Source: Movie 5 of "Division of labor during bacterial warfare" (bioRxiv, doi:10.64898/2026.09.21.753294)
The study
The authors use time-lapse microscopy, microfluidics and simulations to study how E. coli makes and releases colicin E2, a plasmid-encoded DNA-cutting toxin released when a producer cell lyses. Producers also carry an immunity protein. The colicin promoter is repressed by LexA, the SOS-response repressor.

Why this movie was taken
It compares MG1655 colicin E2 producers whose colicin promoter has a LexA-binding site of different strength: low (left), wild type (middle), high (right). The text cites it for attacker-only chambers, with no sensitive competitor; one non-red rod is visible in the left panel at 0 mins and is not explained. Red: constitutive PrpsL-mKate2, marking the producers. Yellow: mVenus driven by the same promoter variant, reporting colicin promoter activity. Grey: transmitted light. Chambers are 25 µm wide, 100 µm long and 1.4 µm high, opening onto a channel of flowing medium; the closed end is at the bottom. 37°C, one frame every 3 min, printed clock 0 to 966 mins. Scale bar length is not stated for this movie.

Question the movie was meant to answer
How do growth, colicin promoter activity and cell lysis in a chamber compare among the three promoter variants?

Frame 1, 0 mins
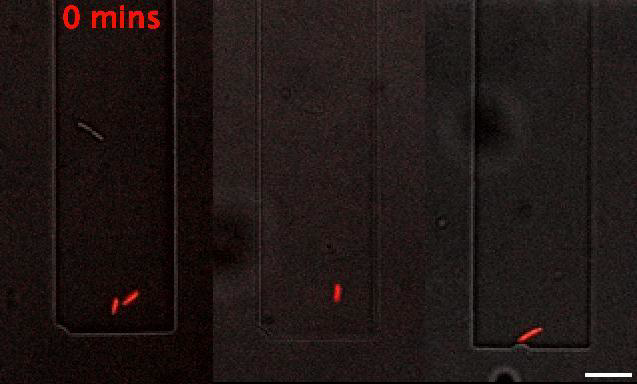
The founding producers in all three chambers are holding their colicin promoter off, as expected when LexA occupies its binding site: each carries constitutive mKate2, but none shows detectable mVenus. Two founders lie near the closed end in the low-strength chamber, one in the wild-type chamber, and one against the end wall in the high-strength chamber. These unequal, tiny starting numbers will affect any comparison of growth.

From other work, DNA damage loads RecA onto single-stranded DNA, which stimulates LexA to cleave itself. As LexA falls, a cell transcribes the colicin E2 operon and makes toxin bound to its immunity protein, then a lysis protein that breaks the envelope and releases the toxin. Releasing colicin therefore kills the producer, while its sisters are protected by immunity. In unstressed populations usually only a few cells fire, probably after chance damage.

The experiment varies how tightly LexA grips the promoter. Weaker binding should make expression leakier or more frequent, costing the colony more cells to lysis; tighter binding should spare growth. That is the prediction, not yet a result.

The rod without mKate2 in the low-strength chamber is unexplained: it could be a stray non-producer, a dead cell or a producer that has lost its label.

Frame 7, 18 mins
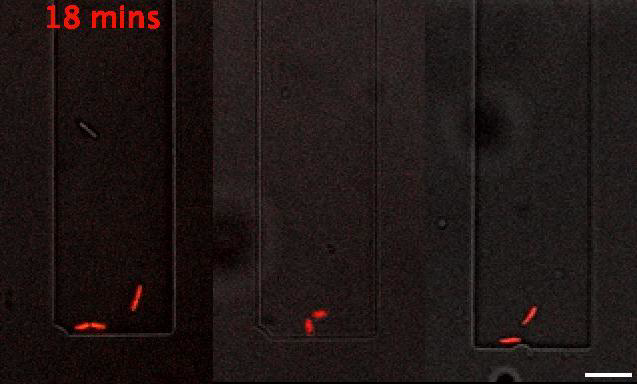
The producers are putting their resources into growth and division, and none has lysed. The high-strength founder, already long, bends at mid-cell and by 15 mins has separated into two daughters; the wild-type founder lengthens, then splits by 18 mins. In the low-strength chamber one of the two producers has elongated and is now pinched in the middle, so it is dividing or has just divided. The founders were therefore at different points in their cell cycles, so division order says nothing yet about LexA-binding strength. The cells also turn and shift between frames, by swimming or Brownian motion, because nothing crowds them yet.

Strong mVenus induction is absent, but the low-strength producers gain a faint mVenus signal from about 12 mins that the other two variants do not, which fits early leak through weakly bound LexA.

The rod without mKate2 is alive: it is constricted at 0 mins, one half has left by 3 mins, and the remaining cell lengthens from about 3 to 5 µm by 18 mins. It is therefore probably a non-producer or a producer that no longer makes its label, not a ghost. A faint unlabelled rod also appears transiently in the wild-type chamber.

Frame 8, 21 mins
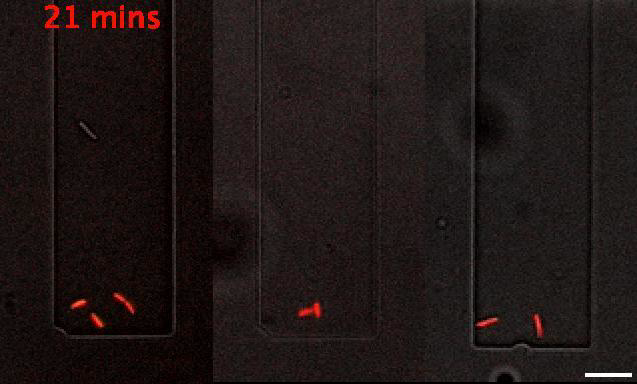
The low-strength producer that was pinched at 18 mins has finished dividing: its two daughters, each roughly 3 µm long judging by the 25 µm chamber width, now lie apart and at different angles. The separation means that the septum has been split and the envelope sealed between them. The second founder is following, since it is longer, about 5-6 µm, and slightly bent with a faint narrowing near mid-cell, where FtsZ probably is already directing constriction. That chamber therefore holds three producers, against two each in the others, but it also started with one more founder.

The wild-type sisters still touch, while the high-strength sisters have drifted apart. All cells keep their mKate2, so none has leaked its contents by lysis.

mVenus remains near background in the wild-type and high-strength cells, while the low-strength cells keep the faint signal seen at 18 mins, so slight leakiness there still looks real. The unlabelled rod stays close to its place and is now about 5 µm long, continuing its slow elongation; it is growing, whether or not it also adheres to the surface.

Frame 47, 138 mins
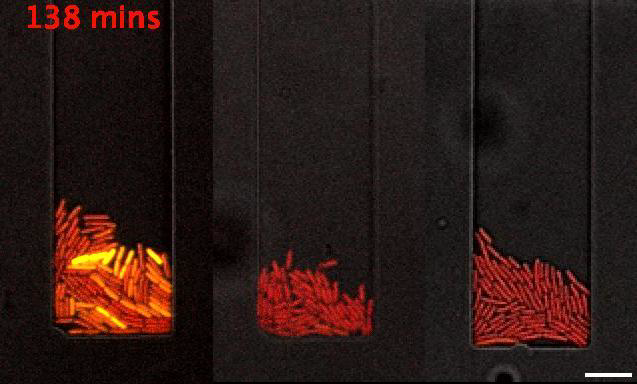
The low-strength producers have begun transcribing from the colicin promoter while still multiplying. Their faint early signal becomes modest mVenus in one cell by 42 mins, and two cells are bright by 60 mins; by 99 mins most glow to some degree, and at 138 mins a few outshine the rest. The variation suggests two layers: weakly bound LexA probably lets many cells leak, while a few fire strongly, through DNA damage or chance LexA loss. A dimmer group at the left front may be a lineage that has stayed repressed or diluted its mVenus by division. Some bright cells are long, which fits SOS-blocked division, though glare may widen them.

The wild-type and high-strength populations remain almost silent. All three have grown from two or three cells to roughly a hundred, with cell area or mKate2 doubling every 22-29 min or so in each, so leakiness has no obvious growth cost yet. Growing cells now push one another toward the open end. Lysis is not clearly visible.

The unlabelled rod goes on lengthening to about 6 µm at 30 mins, roughly doubling in 25 min like the producers, and has left by 33 mins, so it was neither dead nor firmly stuck.

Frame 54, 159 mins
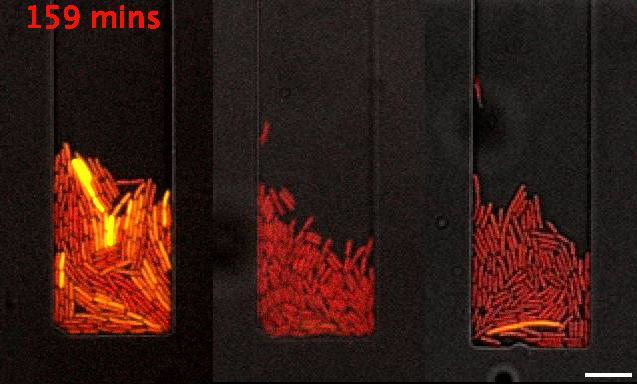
A high-strength producer has escaped repression, so tight LexA binding makes firing rarer but does not abolish it. Against the end wall, one cell gains mVenus steadily as it lengthens to about 16 µm without visibly dividing, bowing off the wall by 159 mins. Induction together with filamentation points to a real SOS response: from other work, SulA blocks FtsZ while growth continues. Its neighbours stay silent and short, so the trigger was probably damage within that cell. A wild-type cell near the closed end also shows faint mVenus from about 150 mins.

In the low-strength chamber, the brightest producer elongates toward the open end and looks swollen at its leading end, perhaps from envelope weakening by lysis protein, though glare exaggerates width. Many sisters stay moderately bright or dim; a bright pair near the closed end fades, probably because growth dilutes mVenus as expression subsides.

All three populations keep expanding, and a few cells slip ahead toward the channel. No lysis is clear.

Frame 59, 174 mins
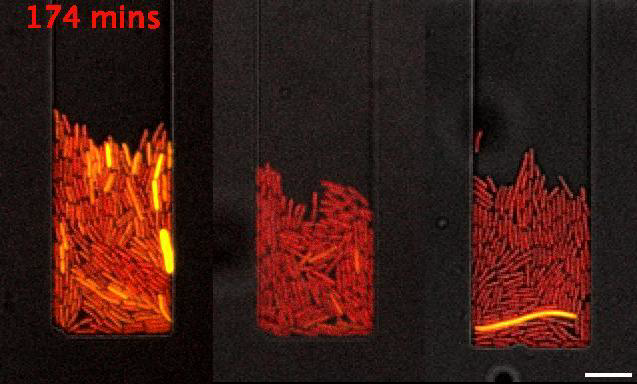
The low-strength population may have lost its first producer. The swollen, brightest cell at its open front persists to 165 mins and is gone at 168 mins, when the cells around it lie scattered with gaps between them and a short mVenus-bright rod has moved about 10 µm ahead of the pack. Sudden loss at full mVenus brightness would fit lysis-protein action, but the scattering fits dislodging and expulsion into the channel equally well, and no remnant stays behind. Two other bright cells at the front disappear by 171 mins, and growth closes the gaps. Against the side wall, another producer brightens and thickens through 174 mins, probably following the same course toward commitment.

The high-strength filament lengthens from about 16 to 23 µm as its mVenus rises, doubling in roughly 30 min, so it still makes envelope and protein at nearly the population rate without visible division, strengthening the SOS reading. Short sisters now fill the space between it and the end wall, pushing it outward.

Several wild-type cells show modest mVenus by 171–174 mins, indicating scattered, weak derepression. All three populations still expand, so any lysis is too rare to outweigh division.

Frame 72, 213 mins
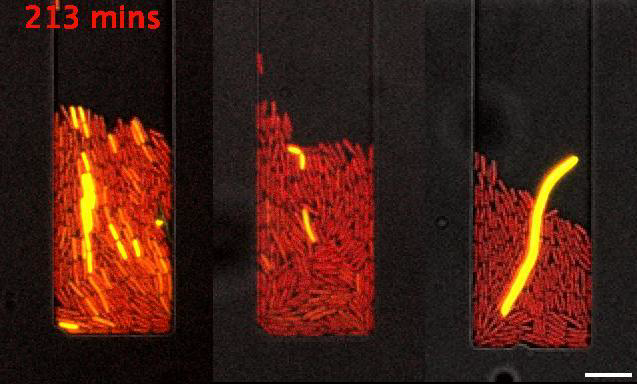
The low-strength chamber now gives the clearest lysis so far. The producer against the side wall swells and brightens to 192 mins, but by 201 mins only a small mVenus-bright remnant is left, surrounded by intact sisters. It was hemmed in, so expulsion is unlikely; lysis protein has probably opened its envelope. Adjacent sisters persist, consistent with immunity. Meanwhile other producers switch on deeper inside, including a cluster that brightens and thickens through 213 mins.

In the wild-type chamber, two producers strengthen their mVenus as a third, weaker one reaches the front and is lost from view. The shorter one has become two touching bright cells by 201 mins, so induction does not always prevent division; growth carries the pair to the front.

The high-strength filament reaches roughly 35–40 µm and widens, though glare contributes, still without visible septa or lysis. Growing neighbours swing it lengthwise until one end protrudes from the front.

The low- and high-strength fronts barely advance overall, as cells escape toward the channel, so occupied area now underestimates growth.

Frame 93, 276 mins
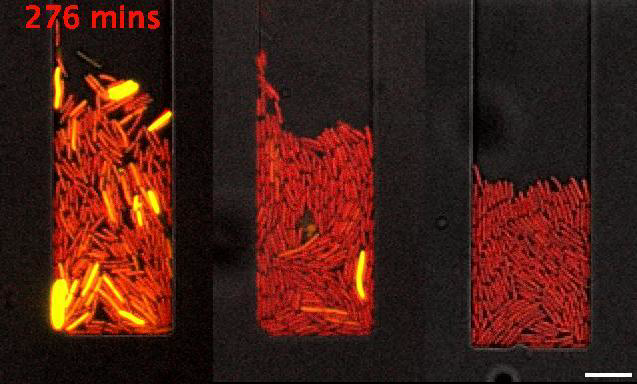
The low-strength population loosens but is not shrinking. Several bright producers vanish; one at the front gives way between 231 and 234 mins to an mVenus-bright blob beside a rod, and the blob fades until only a dim ghost rod remains, a probable lysis. Between 264 and 276 mins the pack opens into loosely packed cells with dark gaps, yet the total cell area stays level, so division is keeping up with lysis and outflow. New producers keep firing, including one in the closed-end corner that swells hugely, still intact.

The wild-type chamber gives its first clear lysis: a hemmed-in producer, bright at 246 mins, is a dim, diffuse remnant by 255 mins. Its neighbours survive, consistent with immunity, and growth has not yet closed the hole. Another producer at the side wall brightens to 276 mins.

The high-strength filament almost stops elongating: it took about 30 min to double near 165 mins, but levels near 45 µm from about 231 mins while staying intensely mVenus-bright, perhaps because toxin production or damage drains it. Neighbours push it mostly out of the pack. It is intact at 249 mins and gone at 252, as the sisters' front falls back; without a remnant, expulsion is likelier than lysis. Its repressed sisters stay densely packed.

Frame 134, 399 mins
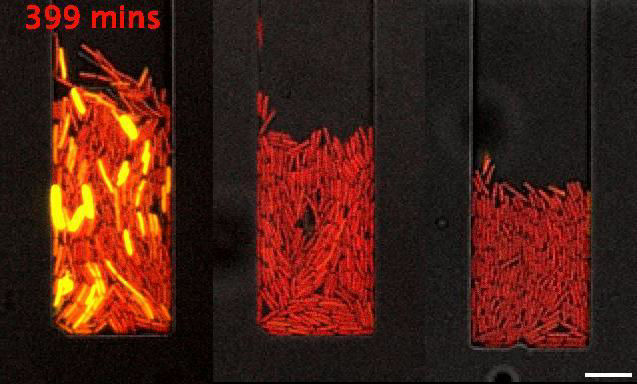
The low-strength population keeps its numbers while repeatedly losing producers. Repressed and weakly leaky cells close most gaps by 336 mins, and their front stays roughly level, with replacement balancing lysis and washout. One hugely swollen producer rides from deep in the pack to just beneath the front, shortens from about 9.5 to 7.5 µm by 369 mins, and at 372 is a bright remnant about 3 µm long, a probable lysis. By 399 mins many new mVenus-bright cells have appeared. Rods without fluorescence ahead of the front are probably ghosts emptied by lysis; one stays fixed throughout.

The wild-type chamber fires more strongly than before. One producer leaves along a side wall at about 16–18 µm by 306 mins. A second grows from about 10 to 20 µm between 303 and 327 mins while brightening, with a shorter bright cell at its tail, and is swept from the front intact after 333 mins. Elongation without visible division suggests SOS. Later producers also ride out, and none remains bright at 399 mins. The earlier lysis remnant holds its place, so its debris is probably stuck.

The high-strength cells stay packed and almost silent. One wall-side patch of weak mVenus moves frontward from 357 mins without strengthening. Their front sits lowest despite minimal induction, so occupied area reflects outflow too.

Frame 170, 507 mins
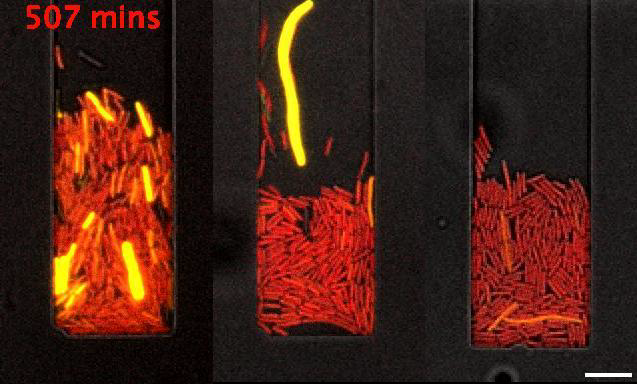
Colicin expression peaks in the low-strength chamber and spills into a burst of lysis. By 414 mins over half of the cell area is clearly mVenus-positive, and three swollen neighbours are lost in turn: one against the side wall collapses to a small bright spot by 417, one nearer the front vanishes between 420 and 423 while hemmed in, and a third rounds up by 426. That body holds its place, then fades to a dark ghost by 483, suggesting a stuck remnant leaking mVenus. Their closeness would suit toxin-driven recruitment of neighbours, but shared induction age explains it equally well. Another swollen producer rides to the front by 477 and is gone at 480, by lysis or outflow. Fewer cells are positive by 507.

A wild-type producer near the closed end shows weak mVenus by 459–465 mins, then lengthens from about 17 µm at 471 to 27 µm at 489 and 38 µm at 504–507, doubling in roughly 30 min with no visible division, which supports a real SOS response. It leaves the pack intact while the front drops back; many sisters were probably swept out with it.

The high-strength population stays packed, but a few elongated producers show modest mVenus by 507 mins, one about 16 µm long, so rare escape from LexA recurs.

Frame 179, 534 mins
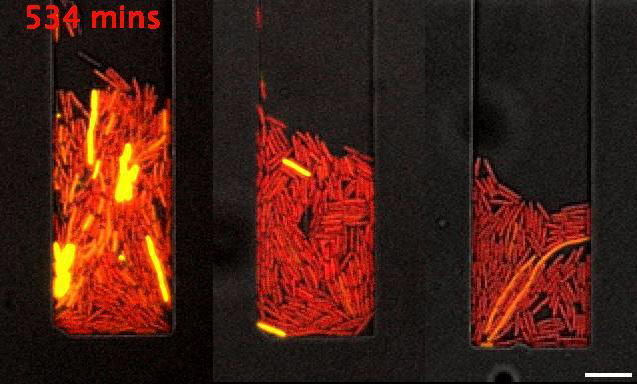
The high-strength producers show that an SOS-like response can run well ahead of colicin production. Near the end wall, a producer grows from about 19 to over 30 µm without visible division, and a shorter neighbour lengthens alongside it, yet both show only moderate mVenus. Tightly bound LexA is probably holding down the colicin promoter while other SOS genes, such as sulA, are already induced. The long filament swings diagonally until it spans the chamber; sisters behind it become loosely packed as the front retreats with no lysis remnants in view, so outflow is the likelier loss.

The wild-type giant has left by 513 mins, still bright and whole when last seen at 510. Its repressed sisters refill the end-wall gap and rebuild the front, while two new, still short producers switch on, one mid-pack from about 519 mins and one in the closed-end corner from about 525.

In the low-strength chamber, a swollen producer deep inside is intact at 525 mins and a small mVenus-bright spot at 528, which then fades: a probable lysis completed within one 3-min interval. Others brighten and the swollen wall-side cluster remains unlysed.

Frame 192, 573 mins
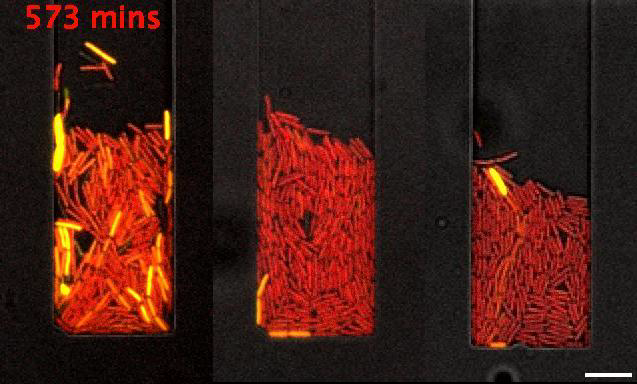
Producers in two chambers show that a promoter response need not end in lysis. In the wild-type closed-end corner, the firing producer elongates, has separated into two by 552 mins, and by 573 mins its apparent descendants lie along both walls with weaker mVenus. Their damage has probably been repaired, so LexA represses again and division dilutes the reporter. Weakly induced, elongated sisters ride out with the growing pack.

In the high-strength chamber, the filament reaches about 40 µm, but only its front part leaves between 546 and 549 mins. A rear portion of roughly 20 µm stays against its neighbour, becomes visibly segmented and dims through 573 mins, so the filament has apparently divided and its rear is recovering. Near the head of this column, a producer then goes from inconspicuous at 561 to intensely mVenus-bright by 567–573 mins, so tight LexA binding limits how often cells fire more than how strongly they can.

The low-strength population loses several front producers together between 543 and 546 mins, more likely washout than simultaneous lysis. The swollen wall-side cluster collapses to thinner cells and a small bright body beside a gap by about 564 mins, suggesting lysis, as new producers switch on around it.

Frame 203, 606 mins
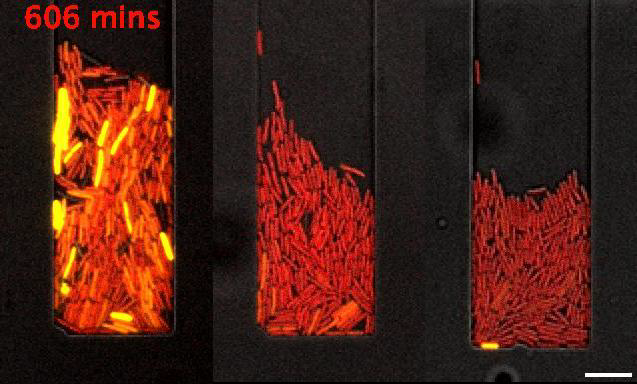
Repressed and weakly leaking cells still outgrow losses in the low-strength chamber: their front advances although more producers fire. One mVenus-bright producer lengthens to about 10 µm by 594 mins, bends, and is probably two touching cells by 606 mins, so strong induction does not always stop division here. The huge wall-side producer near the front thickens yet stays intact throughout, suggesting a variable delay before lysis. The small bright body left by the collapsed cluster holds its place as sisters move past, supporting a stuck, lysed remnant.

In the wild-type chamber, the former firing lineage dims further into short, weakly mVenus-positive cells, consistent with LexA repression returning and growth diluting the reporter. A gap opens at the end wall by 588 mins and then refills as sisters stream out along one wall.

The bright high-strength front producer is gone by 579 mins without a clear remnant, so lysis and expulsion remain possible. Another, at the end wall, brightens while staying about 3.5 µm long; stalled growth would let mVenus accumulate undiluted.

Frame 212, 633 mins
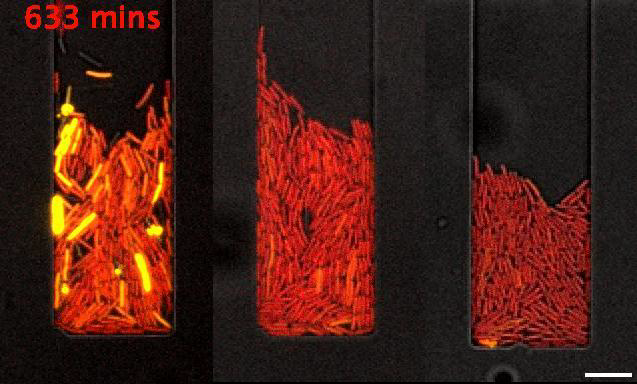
The low-strength chamber shows another burst of lysis like that at 414–426 mins, with at least three swollen producers probably lysing within about ten minutes. A producer near the closed end, thick at 624 mins, is a small mVenus-bright spot by 627; the huge front wall-side mass gives way between 624 and 630 to a round body beside thinner cells; and a hemmed-in producer at the opposite wall, intact though irregular at 630, is a compact blob by 633. Rounding probably follows breakage of the wall that holds the rod shape. These cells lie well apart, so direct contact does not explain the timing. Other swollen producers persist, so the delay before lysis varies. The front falls back, but many mVenus-dim cells leave too, so outflow contributes.

The high-strength producer at the end wall dims from about 618 mins and becomes irregular without elongating. Growth is too slight to dilute mVenus this fast, so it is probably leaking: a likely first lysis in this chamber.

Wild-type cells stay largely repressed, and their front advances.

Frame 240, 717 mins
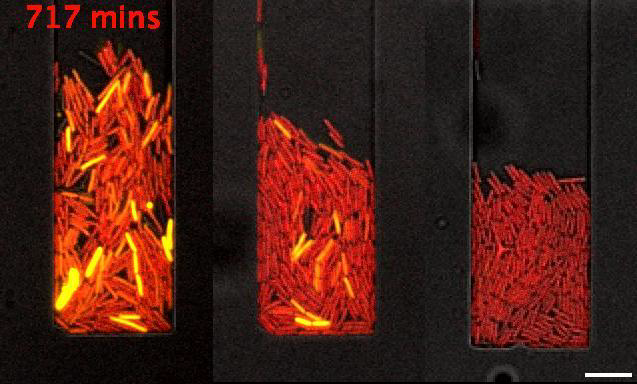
The wild-type producers go through their broadest burst of colicin promoter activity so far, then mostly recover. One producer near the closed end switches on at about 636–639 mins, grows to roughly 12 µm while brightening, and divides: it is two cells by 666, and the front daughter has split again by 675. A neighbour fires separately from about 663–669 mins. By 690 mins a chain of bright cells reaches toward the front, then dims by 717. Division during firing is visible here, so shared inheritance explains much of the cluster, though signalling between neighbours cannot be excluded. A swollen wall-side producer rides intact to the front edge by 687 mins and is gone at 690, probably through outflow.

In the low-strength chamber, the swollen wall-side producer still intact at 642 mins is a body under 2 µm long at 645, a probable lysis. A swollen front producer becomes ragged by 675 mins; at 690 mVenus-positive rods lacking clear mKate2 lie there, suggesting lysis. Growth still rebuilds the front by 717 mins as another producer swells in the closed-end corner.

The high-strength end-wall producer fades away, strengthening the lysis reading. A weakly induced filament projects from the front at 660 mins and has left by 663, leaving a nearly silent population.

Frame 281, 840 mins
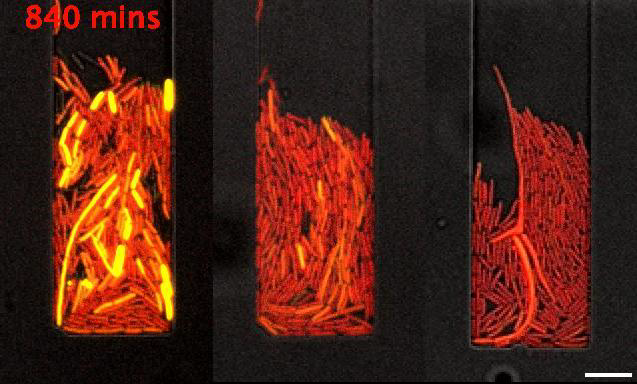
A high-strength producer is growing as a branched cell, showing that loss of normal division and shape need not bring strong colicin expression. A three-pointed body already present mid-pack at 717 mins lengthens its arms, which still join without a visible septum at 801. By 816 mins the lower arm has separated from the junction, leaving a short stub there, so the branched cell has divided at one arm. By 840 mins the freed filament reaches the end wall and the upper arm projects past the front, each roughly 30 µm and only weakly mVenus-positive. Misplaced wall growth is probable, but SOS cannot be read from shape alone. The junction moves only about 3 µm, so the arms probably brace it: one pocket empties while sisters on the other side pile up, raising the front from about 35 to 50 µm.

In the wild-type chamber, the end-wall producer stays swollen to 756 mins, is ragged at 759 and a small bright spot at 762, then loses its mVenus by 777, a convincing lysis. A broad, weakly mVenus-positive group appears from about 800 mins, near and far from that site, so recruitment by released toxin is possible but inheritance fits too.

Low-strength producers keep firing heavily. Ragged mVenus-bright fragments near the closed end at 840 mins suggest lysis, while an apparent filament about 35 µm long spans half the pack.

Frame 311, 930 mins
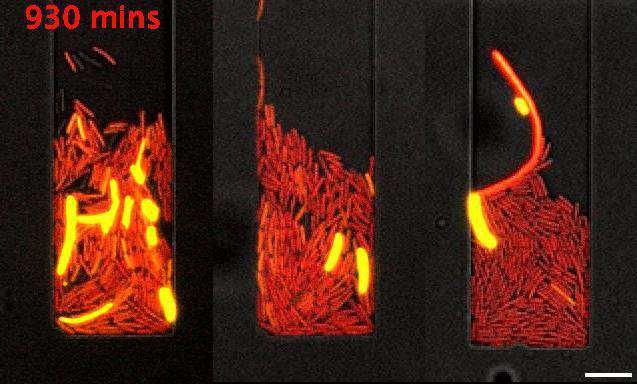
The high-strength sisters show how much of their usual low front is outflow. While the bent remainder of the branched cell spans the chamber, they fill the pocket beside it and reach the top of the field by 903–915 mins, the largest cell area of any chamber. Between 915 and 921 mins the bent cell leaves and nearly half of the cell area goes with it. By 915 mins the bent cell had lost mKate2 around its corner, suggesting leakage without strong colicin induction, perhaps after mechanical or envelope damage.

The separated lower filament, nearly 40 µm long and still mVenus-poor, is pushed out of the front. Several producers fire around it: one at the end wall from 849 mins lies alongside, an oval one sits further forward, and one at the filament's tail appears by 870–873 and swells intact to about 13 µm. The tail cell may have divided off the filament's tip, inheriting its SOS state, but simple contact is possible.

The wild-type firing group dims by 885 mins; two new producers then brighten and thicken near the closed end between 900 and 930 mins.

The long low-strength producer leaves the front at 885 mins as one continuous cell, supporting a true filament and expulsion rather than lysis. Other producers keep firing and swelling, as repressed or weakly leaky sisters maintain the population.

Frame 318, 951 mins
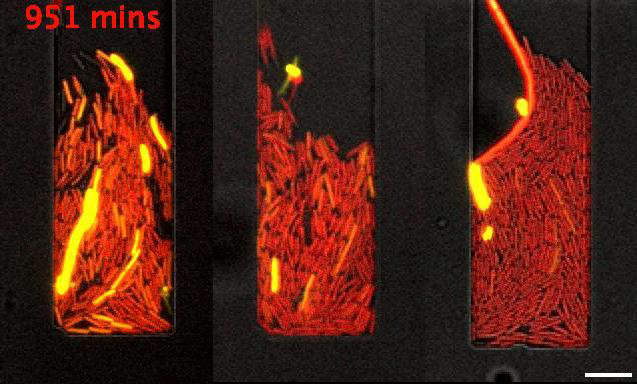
Producers in all three chambers continue along separate fates. In the low-strength chamber, the swollen producer at the side wall near the closed end collapses between 930 and 933 mins, leaving a small mVenus-bright spot and a streak with little mKate2, a convincing lysis. The curved one beside the end wall lengthens and dims, probably recovering, while the wall-side giant stays intact.

In the wild-type chamber, growing sisters carry the two swollen producers about 19 µm to the front within 12 minutes. By 951 mins neither is intact there: a crumpled mVenus-bright body with trailing strands lies ahead of the front, so one probably lysed and the other lysed or washed out. A new producer brightens near the closed end from 942 mins.

The high-strength producer at the filament's tail pinches off a small mVenus-bright body, separate by 948 mins. Polar division is likelier than lysis, since the parent stays bright. Repressed sisters advance roughly 30 µm along the opposite wall, bending the filament outward. A bright oval body ahead of the front barely moves, so it is probably stuck.

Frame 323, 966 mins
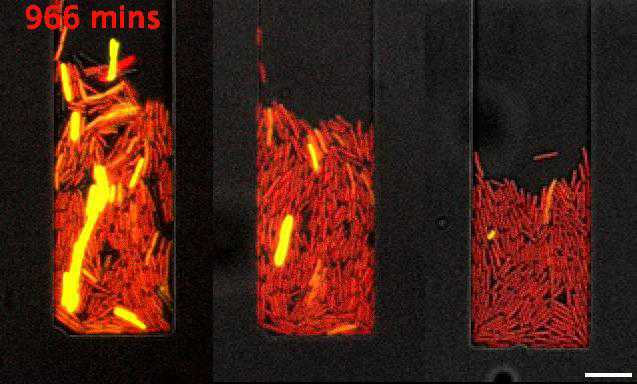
Outflow strips the high-strength chamber of its strongest producer before it visibly lyses. The long filament and its firing, still intact tail cell disappear together between 954 and 957 mins, and the repressed sisters' front falls back by up to about 25 µm by the end, with nearly 40% of the cell area lost. The bright oval body, held in place until then, comes loose with them and has left by 966 mins. The pinched-off body stays short and dims, suggesting a non-growing fragment that leaks, not a healthy daughter.

In the wild-type chamber, one producer thickens and lengthens from about 8 to 12 µm. A weaker filament is replaced by several short mVenus-positive cells by 963 mins, probably its daughters. The low-strength curved producer likewise separates into a chain, supporting recovery, as the giant persists unlysed and another brightens at the end wall.

The movie ends with firing and lysis frequent in the low-strength chamber, sporadic in wild type and rare in high-strength. All three populations persist, but outflow and single chambers prevent ranking their growth.

